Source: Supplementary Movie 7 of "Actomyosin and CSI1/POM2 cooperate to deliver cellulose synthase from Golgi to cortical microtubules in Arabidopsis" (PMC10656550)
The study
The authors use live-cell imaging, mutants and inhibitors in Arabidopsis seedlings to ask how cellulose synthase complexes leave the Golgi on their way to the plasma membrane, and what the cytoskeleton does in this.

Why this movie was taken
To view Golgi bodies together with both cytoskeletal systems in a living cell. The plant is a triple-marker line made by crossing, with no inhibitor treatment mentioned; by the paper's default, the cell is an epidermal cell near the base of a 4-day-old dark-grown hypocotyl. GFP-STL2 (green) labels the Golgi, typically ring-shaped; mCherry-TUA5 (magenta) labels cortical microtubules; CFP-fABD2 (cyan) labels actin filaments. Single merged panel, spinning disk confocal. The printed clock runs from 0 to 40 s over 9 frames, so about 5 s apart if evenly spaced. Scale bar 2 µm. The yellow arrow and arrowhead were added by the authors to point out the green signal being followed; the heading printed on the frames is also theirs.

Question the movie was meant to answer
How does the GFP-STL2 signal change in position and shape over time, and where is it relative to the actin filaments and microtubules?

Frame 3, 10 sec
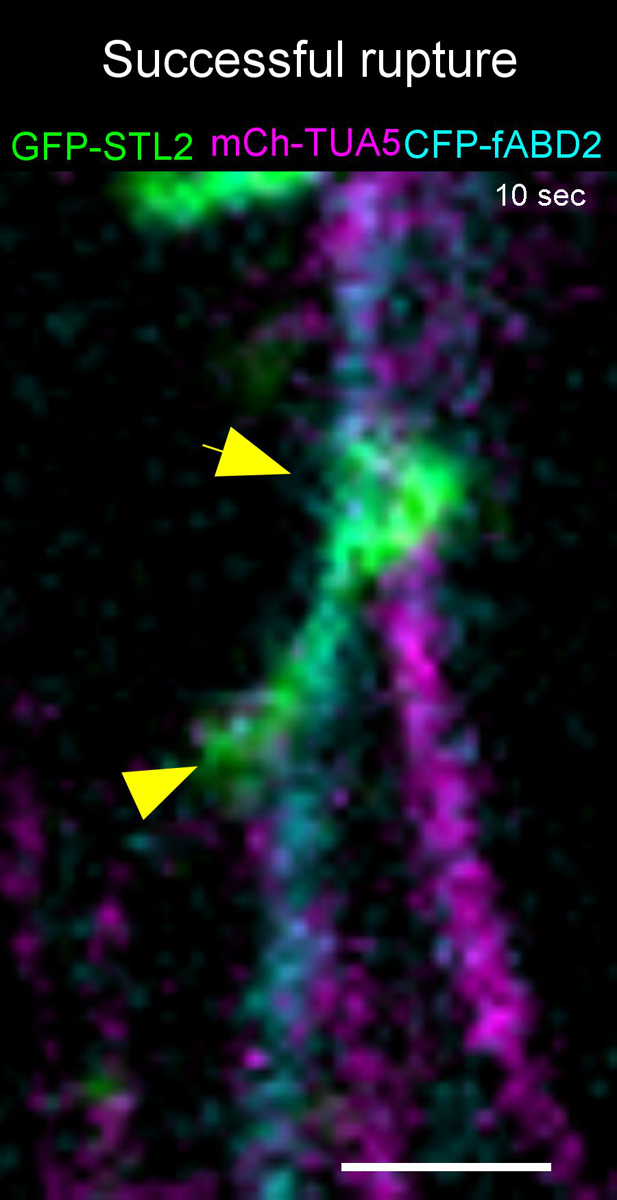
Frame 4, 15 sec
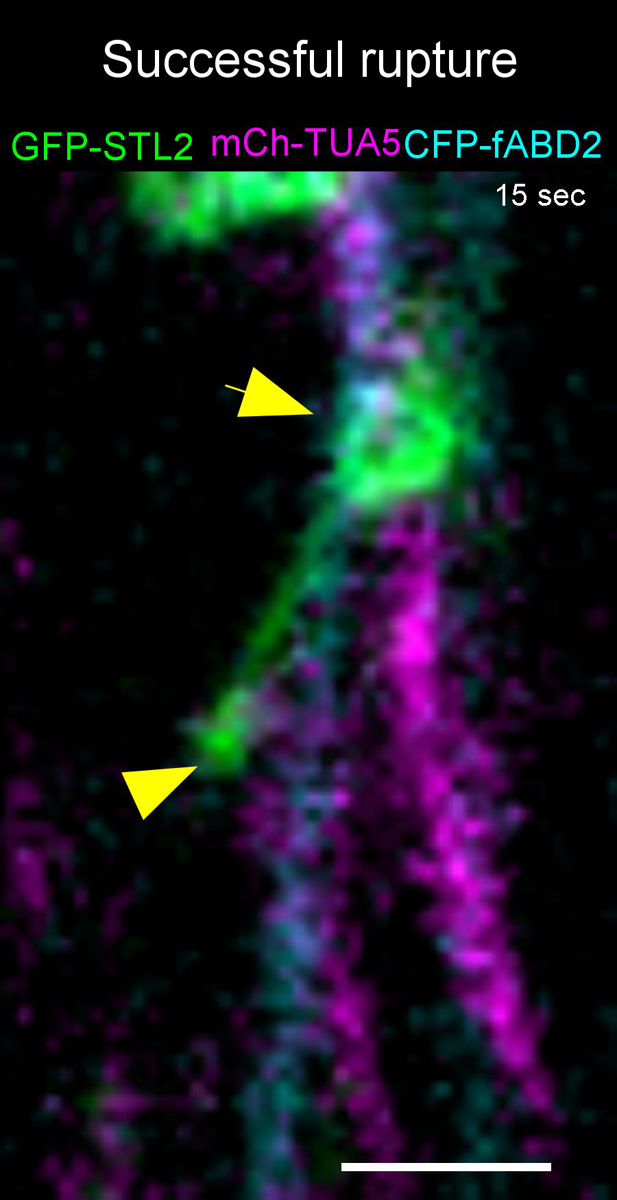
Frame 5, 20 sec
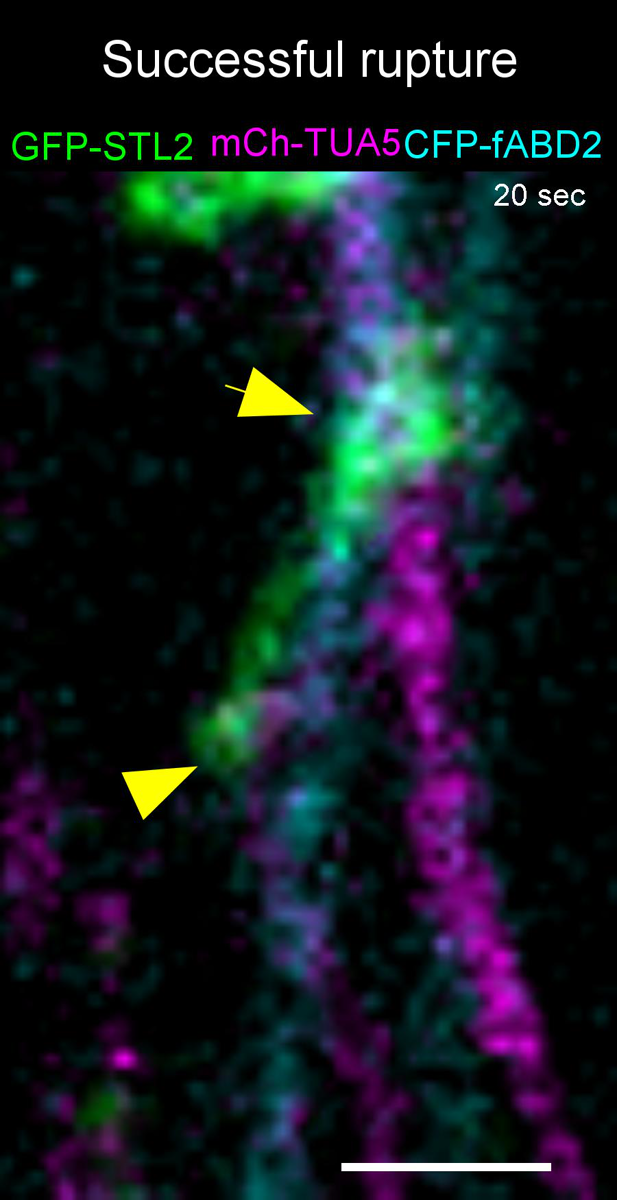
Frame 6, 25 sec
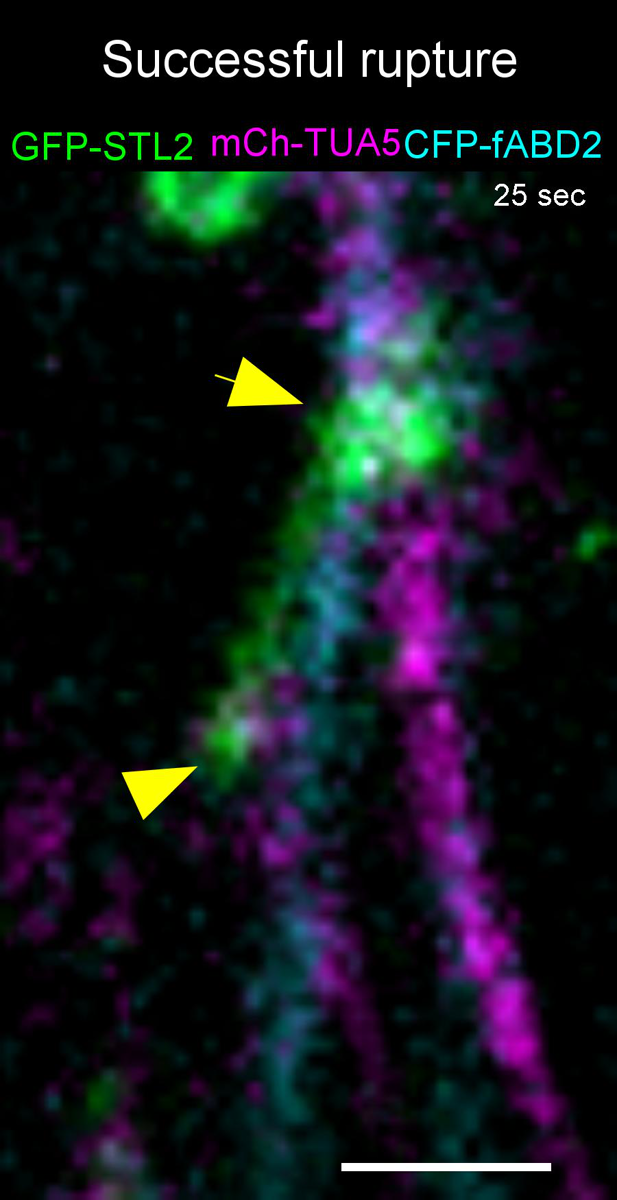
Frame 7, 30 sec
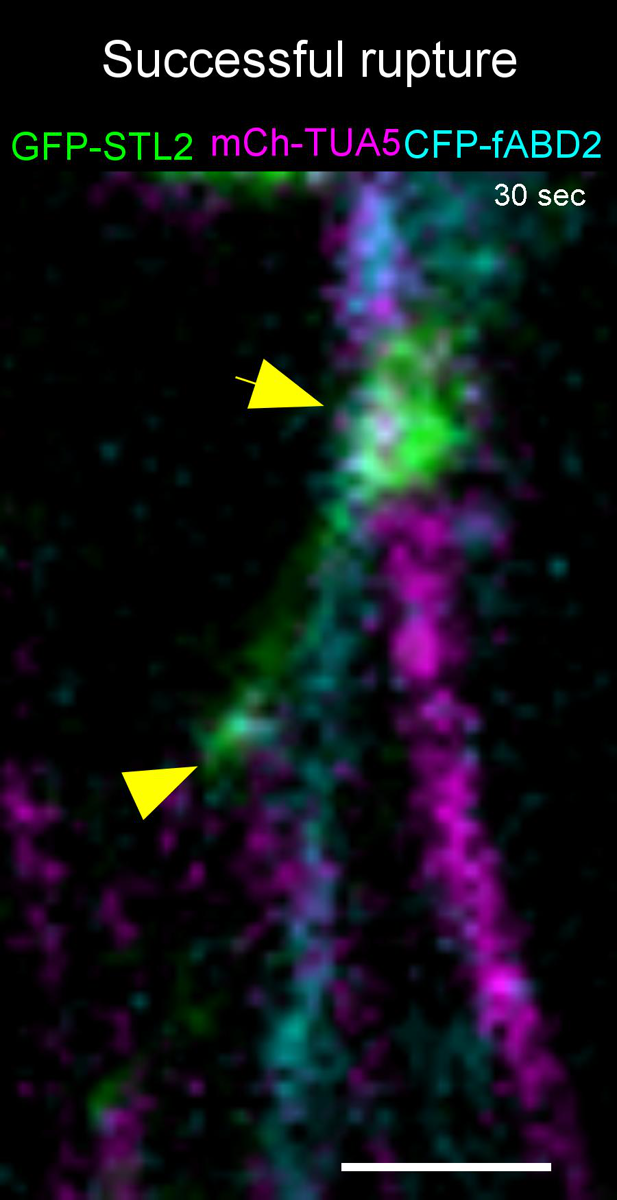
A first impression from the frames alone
The tail end is towed first and then held: slip followed by a lasting catch beside the end of a faint microtubule strand. Seen: between 5 and 10 s the tail end moves forward with the Golgi. From 10 to 40 s it stays almost fixed, both under the stretched tubule and after the body has gone. It lies off the main actin branch and the bright bundle, close to the visible end of the faint TUA5 strand. Inference: the anchor forms or engages during the movie. It could slide along the microtubule and lock at its end, at a lattice defect or at a crossover. That differs from an attachment that was rigid throughout. Established: CSI1 links cellulose synthase to microtubules, so it is a candidate, but it is not labelled here.

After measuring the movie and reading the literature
Golgi tail slides, then sticks, as already published
The end of a thin membrane tail pulled out of a plant Golgi body moved about 2 micrometres within one 5-second step and then held still for half a minute, which is real but is already described by the authors for this very example; they attribute such holding to the linker protein CSI1.

What cannot be tested comes first. CSI1 is not labelled in this movie, there is one event, and the tow occupies one 5 s step. The cause of the holding is therefore untested here.

A Golgi body carrying GFP-STL2 runs along actin and leaves a membrane tail behind. The first reader proposed that the tail end is towed, then held near the end of a faint microtubule, so that the anchor engages during the movie.

The movement and hold are real. Using green signal rather than the authors' frozen arrowhead, and correcting 0.15 µm of drift, the tail end moves 2.1-2.4 µm between 5 and 10 s. It then stays within about 0.2 µm from 15 to 40 s, even after the body leaves. A faint TUA5 strand lies under the start and leads toward the hold site. An attachment fixed throughout is excluded; sliding versus release and re-attachment is not resolved.

A slip followed by a final hold appears in 4 of 6 tail events across the movies: this one, Movie 9, Movie 10 and one in Movie 11. Movie 8 retracts, and another Movie 11 tail is held from the start. In Movies 10 and 11 the end also holds before it slips, so "tow first" is not the general order.

The microtubule-end idea is weak. At 0 s the strand stops about 0.75 µm short of the hold site, and the Movie 9 end stops on a microtubule that continues past it.

The best explanation is sliding along the microtubule and a firm catch by CSI1, about 60% for this event. In Movie 11 one of one slip-then-hold events stops beside a CSI1 spot present since the first frame. The paper reports no retraction in 47 tails with CSI1, and retraction in 13 of 13 without it and 35 of 35 in csi1-3. Against this, that same Movie 11 tail first held for 15 s with no visible CSI1, ended about 0.3 µm from the CSI1 peak, and lies among overlapping Golgi.

None of this is new. The paper states, for this panel, that the end "sometimes moved along microtubules for some distance before becoming stationary". It plots tail-end displacement and says ends become stationary on meeting CSI1, citing this panel for the sliding. What remains is the end, defect or crossover question, for which the evidence here is one noisy strand.

By eye, the figure and movie clocks disagree, so slide speeds should not be quoted.

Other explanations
(a) Release and re-attachment, about 28%. The first tail lets go and the body, level with the later hold site at 5 s and about 0.9 µm to its right (centre about x 324, y 815 px), makes a new contact. For: the hold site is off the straight path, and 5 s sampling cannot exclude it. Against: the strand joins both places; in Movie 11 intermediate positions are seen at 40 and 45 s, and in Movie 9 stepwise movement.
(b) Lock at a microtubule end, lattice defect or crossover, about 7%. For: the hold site is beside the visible upper end of the faint strand, and the paper's cartoon draws it at a tip. Against: 0 of 1 other TUA5-labelled holds is at an end (Movie 9, TUA5 row maximum 42-61 across the stop), and here the strand stops short of the site at 0 s. A defect or crossover cannot be tested at this resolution.
(c) Other local catch or friction, about 4%: the 15 s hold without visible CSI1 in Movie 11 keeps this open.
(d) Rigid attachment throughout, drift or arrowhead illusion, about 1% together: the green ends move 2.1-2.4 µm against 0.15 µm drift.

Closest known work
Nearest, opened: PMC10656550 (source paper). Same event, slip then hold stated, holding assigned to CSI1. Left as new: only whether tail ends stop preferentially at microtubule ends, which is untested and not supported by Movie 9. PMC4906169 (opened, keyword passages only): STELLO proteins in the Golgi and cellulose synthase trafficking; no tail anchoring in the passages read. Search openings only, not opened: PMC7090928 (membrane tubules pulled by dynamic microtubule tips, other systems); PMC12407084 (kinetochore coupler that slides and shows a direction-dependent catch bond; physical analogy only); PMC5665954 (Golgi carrier fission with RAB6, myosin II and KIF20A near microtubules).

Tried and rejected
Arrowheads as evidence of holding: rejected, because they are frozen from 10 s. Drift as the cause: rejected (0.15 µm). GFP bleed-through as the red patch: unlikely, not excluded. A small-disc CSI1 readout in Movie 11 was off-centre and uninformative, and the "yellow anchor" readout was contaminated by the arrow; the peak search and images were used instead. Movie 10 was first judged from arrowheads only; its green signal now shows the end at y 769 px (5-15 s), 724 and 681 (20, 25 s), then 669-673 (35, 40 s), about 1.3 µm of slip against a reference moving only a few px in usable frames (the reference failed at 25 s), and 30 s is obscured by a passing Golgi. A second spot stays near y 760, so shedding of a piece of membrane is possible there. Movie 8 segmentation merges with a passing Golgi at 10 s and was used only qualitatively.

